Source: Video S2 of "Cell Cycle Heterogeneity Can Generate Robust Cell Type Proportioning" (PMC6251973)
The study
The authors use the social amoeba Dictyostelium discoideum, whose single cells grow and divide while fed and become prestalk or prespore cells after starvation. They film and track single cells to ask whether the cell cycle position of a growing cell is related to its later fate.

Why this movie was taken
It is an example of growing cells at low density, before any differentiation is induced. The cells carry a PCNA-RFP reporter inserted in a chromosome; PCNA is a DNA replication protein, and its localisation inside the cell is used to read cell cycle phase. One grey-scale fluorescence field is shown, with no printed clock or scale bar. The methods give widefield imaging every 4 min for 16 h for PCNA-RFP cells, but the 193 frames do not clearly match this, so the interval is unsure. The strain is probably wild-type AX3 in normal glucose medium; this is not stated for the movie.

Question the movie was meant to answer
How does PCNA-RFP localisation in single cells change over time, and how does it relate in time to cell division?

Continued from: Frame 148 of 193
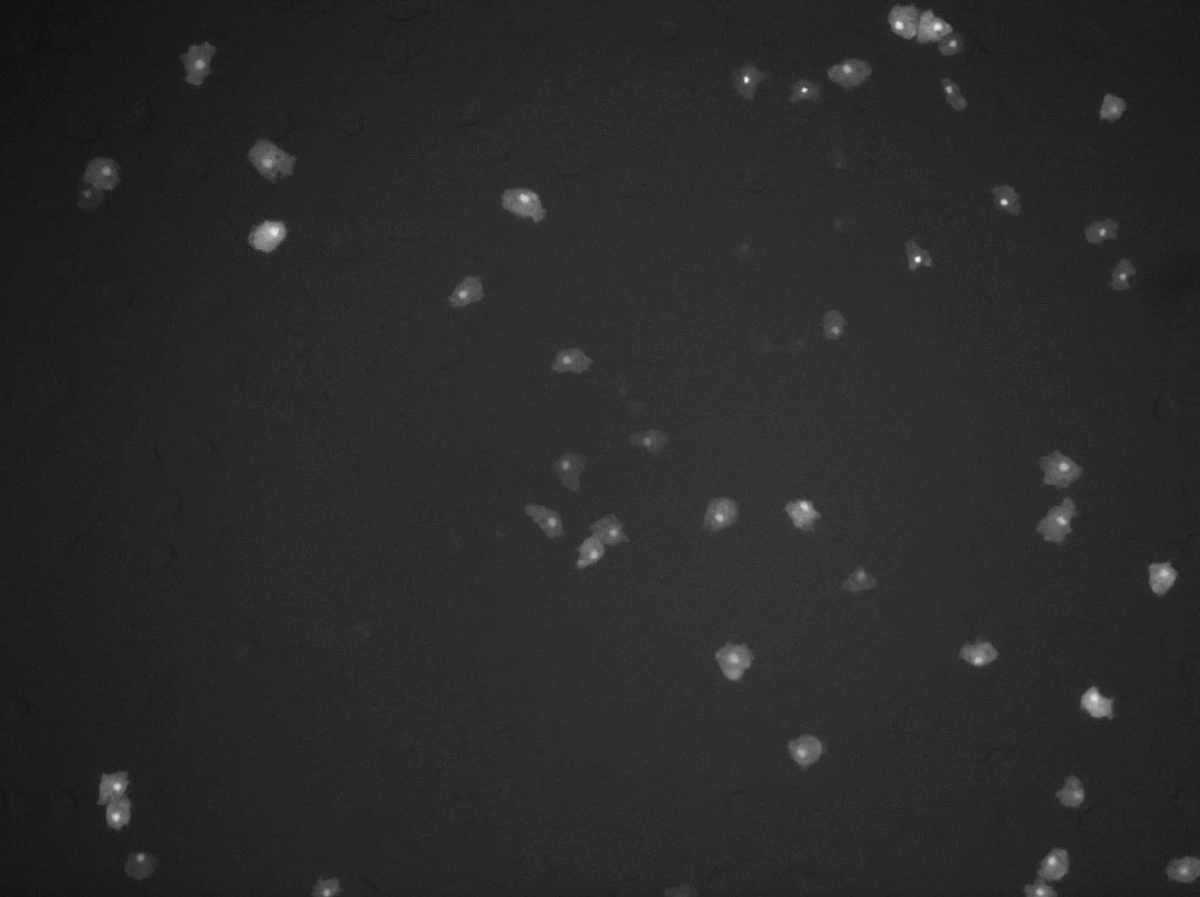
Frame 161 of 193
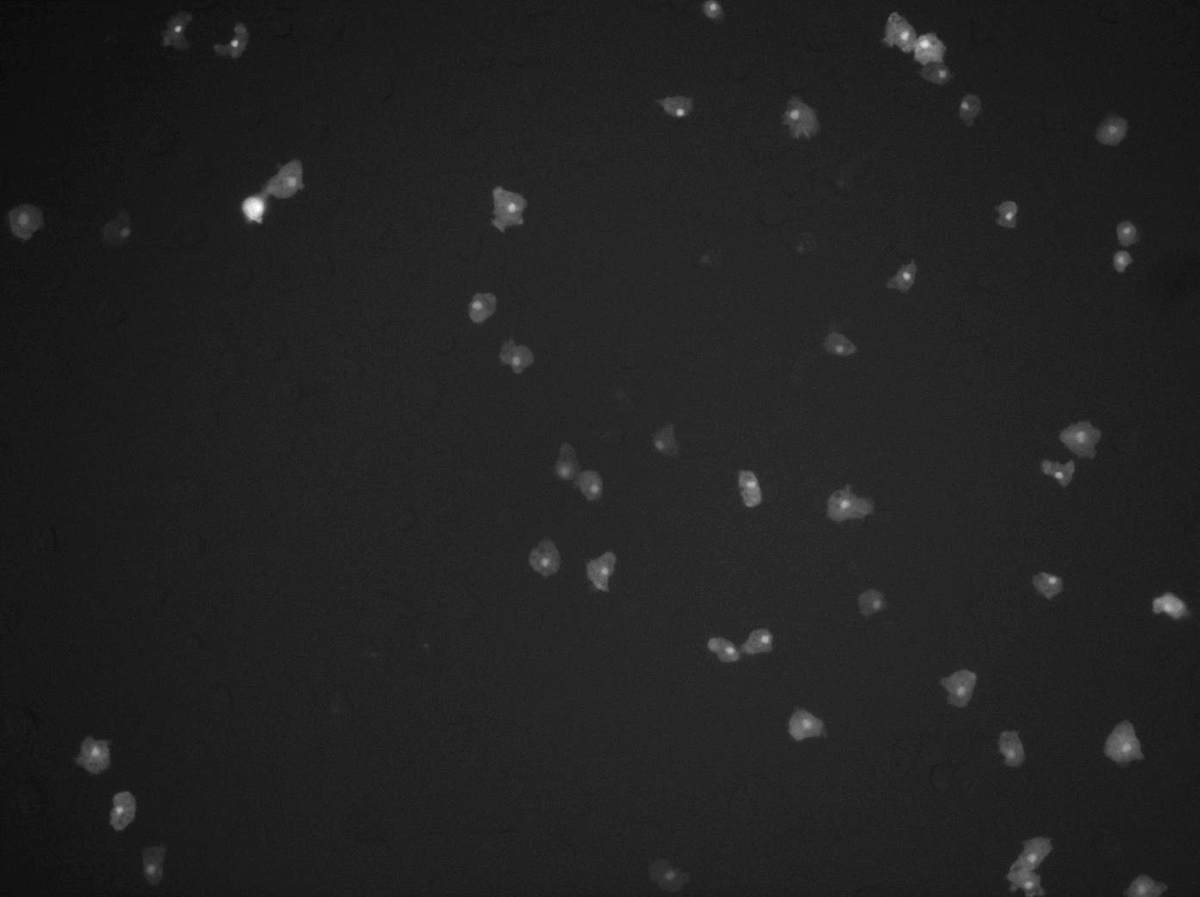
Three more amoebae, well apart from one another, go through mitosis, and for some this closes a whole cell cycle. The lower cell of the large touching pair at the right still has its nucleus at frame 151, is smooth with evenly spread PCNA at 152, and is two small nucleated daughters at 153. It and its partner are the sisters born at 54, yet the partner stays nucleated and single through 161, so shared birth and contact do not fix the moment of mitosis. The large cell below the central group is evenly labelled at 154 and 155 and two cells at 156. It descends from the early division at 34, giving a cycle of 122 frames, about 8.1 h if frames are 4 min apart. The upper-left cell nearest the top edge, born at 50, stays nucleated through 158, rounds up with dispersed PCNA at 159, and is two daughters at 160. In all three, nuclear PCNA persists until the last view or two before division, so its loss marks mitosis rather than the preceding G2.

The lower-central sisters touch again at 158-159 as separate nucleated cells, probably a chance re-encounter. The brightest upper-left cell rounds up intensely but remains single, with a bright centre.

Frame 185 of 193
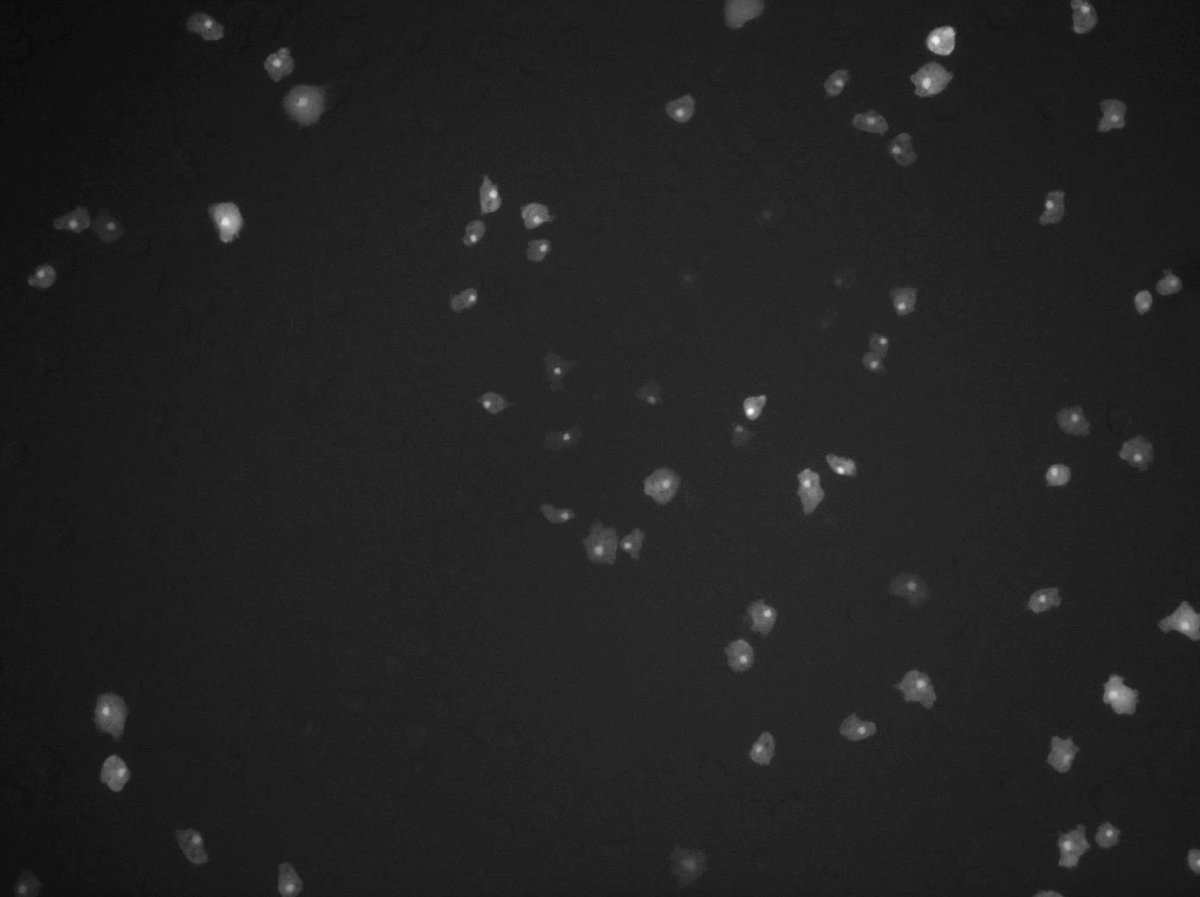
A concentrated wave of mitoses passes through the field, with about twelve amoebae dividing, most of them in the central group. Every one shows evenly spread PCNA in at least one view. The close-up shows two that differ: a large right-hand cell whose nuclear PCNA forms a crescent at 163-168 is dispersed only at 169 and two cells at 170, while a brighter central cell stays round and even from 168 to 171 before splitting at 172. Mitotic duration thus varies severalfold. A lower-central cell is even at 164-165 and two at 166; a far-left cell is even at 177 and two at 178.

Many of these cells finish a cycle begun on film. Two neighbours left of centre, sisters born at frame 76, split at 172 and 173. The lower-central cell divides ten frames after the sister it was born with at 34, the large right-hand cell 17 frames after its own sister. Clustering is therefore partly shared birth time. The daughters again have compact, bright nuclei.

At 185, a cell at the top edge is smooth and lacks a distinct nucleus, so it is probably mitotic. The round, enlarged upper-left cell still has nuclear PCNA and may follow. Its brighter neighbour rounds again at 181 without dividing.

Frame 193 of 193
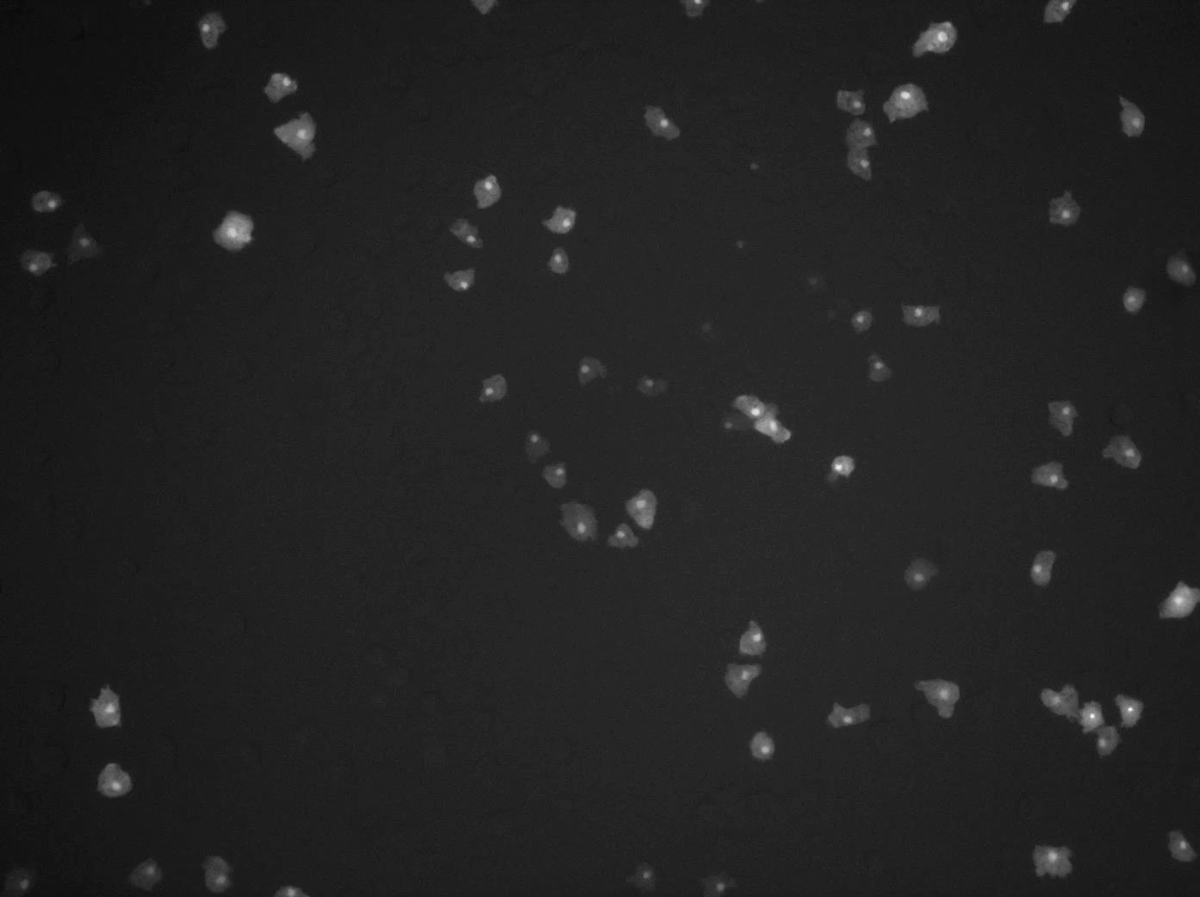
Four more amoebae complete the mitotic switch before the film ends. The smooth cell at the top edge was indeed mitotic, since two small nucleated cells replace it by frame 186. A dim cell at the bottom edge shows the full order: it has a nucleus at 185, is round with evenly spread PCNA at 186 and elongated at 187, and is two daughters with compact nuclei by 188. A very faint central cell is diffuse at 186 and paired nuclei at 187. In the close-up, the bright lower-right cell keeps nuclear PCNA through 190, is lobed and evenly bright at 192, and has split into two nucleated daughters by 193, beside passing neighbours.

The enlarged upper-left cell, one of the bright sisters born at 55, flattens into an irregular outline and is still single after 138 frames, longer than any complete cycle timed from the sister pairs. Its brightest neighbour also never divides, although followed for about 180 frames.

About sixty cells are now visible, up from about twenty, mainly through division, though some crawled in. Throughout, PCNA dispersal marks mitosis and its return marks mitotic exit, while the S-to-G2 boundary remains unresolved at this magnification.

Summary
Growing Dictyostelium amoebae crawl and feed as individuals, enlarge through a long interphase, then divide in a brief, rounded mitosis. PCNA-RFP stays concentrated in one nucleus through interphase, spreads evenly through the cell at mitosis and returns to both daughter nuclei. Other work explains this fast switch by a nuclear envelope that persists but becomes permeable in mitosis (PMC10216430), and reports no G1, an S phase of about 30 min and an M phase of about 10 min in a cycle of about 8 h (PMC3386910).

At least 44 divisions are visible. The first are isolated (frames 15–16, 31–32, 33–34); groups follow at 49–60, 71–96, 144–160 and 164–193, with single events between. Frames 105–122 and 132–143 were almost entirely interphase. Visible cells rose from about twenty to about sixty, mainly by division, with some crawling in. Touching cells kept separate nuclei and usually parted, as expected before starvation triggers aggregation.

The interval is not printed, but 4 min fits: the film would last 12.8 h, within the 12–14 h the paper gives for growth filming, and a threefold rise matches its 8.3 h average cycle.

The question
The link to division is clear. PCNA is nuclear until the last view or two before division, disperses for one view in most cells, two in some and four in one (168–171), and is concentrated again around separation. Good examples are 52–54 (right-hand pair), 103–105 (centre), 144–148 (upper right) and 185–188 (bottom edge). At about 4 min per frame, most dispersal fits the published M phase.

Division to division can also be followed. Four sister pairs born on film divide again after 122 and 132, 110 and 128, 99 and 116, and 96 and 97 frames, about 6.4–8.8 h at 4 min. The film's end favours short cycles in this sample, so time since division gives only approximate cycle position.

Within interphase, the change is gradual. Nuclear enrichment is highest just after division, then falls over about 25 frames, and the bright nuclear area nearly doubles by 95 frames. Some large nuclei become rings or crescents just before mitosis (80–82, 163–168). S-phase foci and the S-to-G2 boundary are not resolved, and fate is not tested here.

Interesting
First, divisions cluster partly because of shared birth: late dividers include daughters of cells that divided at 34–76. One pair of sisters divides within one frame of each other, others 10–18 frames apart. I am confident of these four pairs, but not that sisters are more alike than other cells. Full lineage tracking could compare sisters with equally old non-relatives.

Second, the brightest upper-left amoeba rounds repeatedly yet stays single for about 180 frames, longer than any complete cycle timed here, and keeps its nucleus each time. A bright neighbour has waited 138 frames since birth. They could be delayed in G2, burdened by excess reporter or polyploid. I am fairly sure they stay single, but unsure why. DNA staining and longer tracking across reporter levels would help.

Third, PCNA often returns to two nuclei while the daughters are still joined (frames 72, 90, 124), although one cell is pinched with no nuclei (172). In other work a freely diffusing nuclear reporter reaccumulates only after cytokinesis (PMC10216430), so early PCNA return could reflect binding to chromatin as replication starts, or simply faster import. My confidence is moderate. Faster confocal imaging with both reporters and a DNA synthesis label would test it.

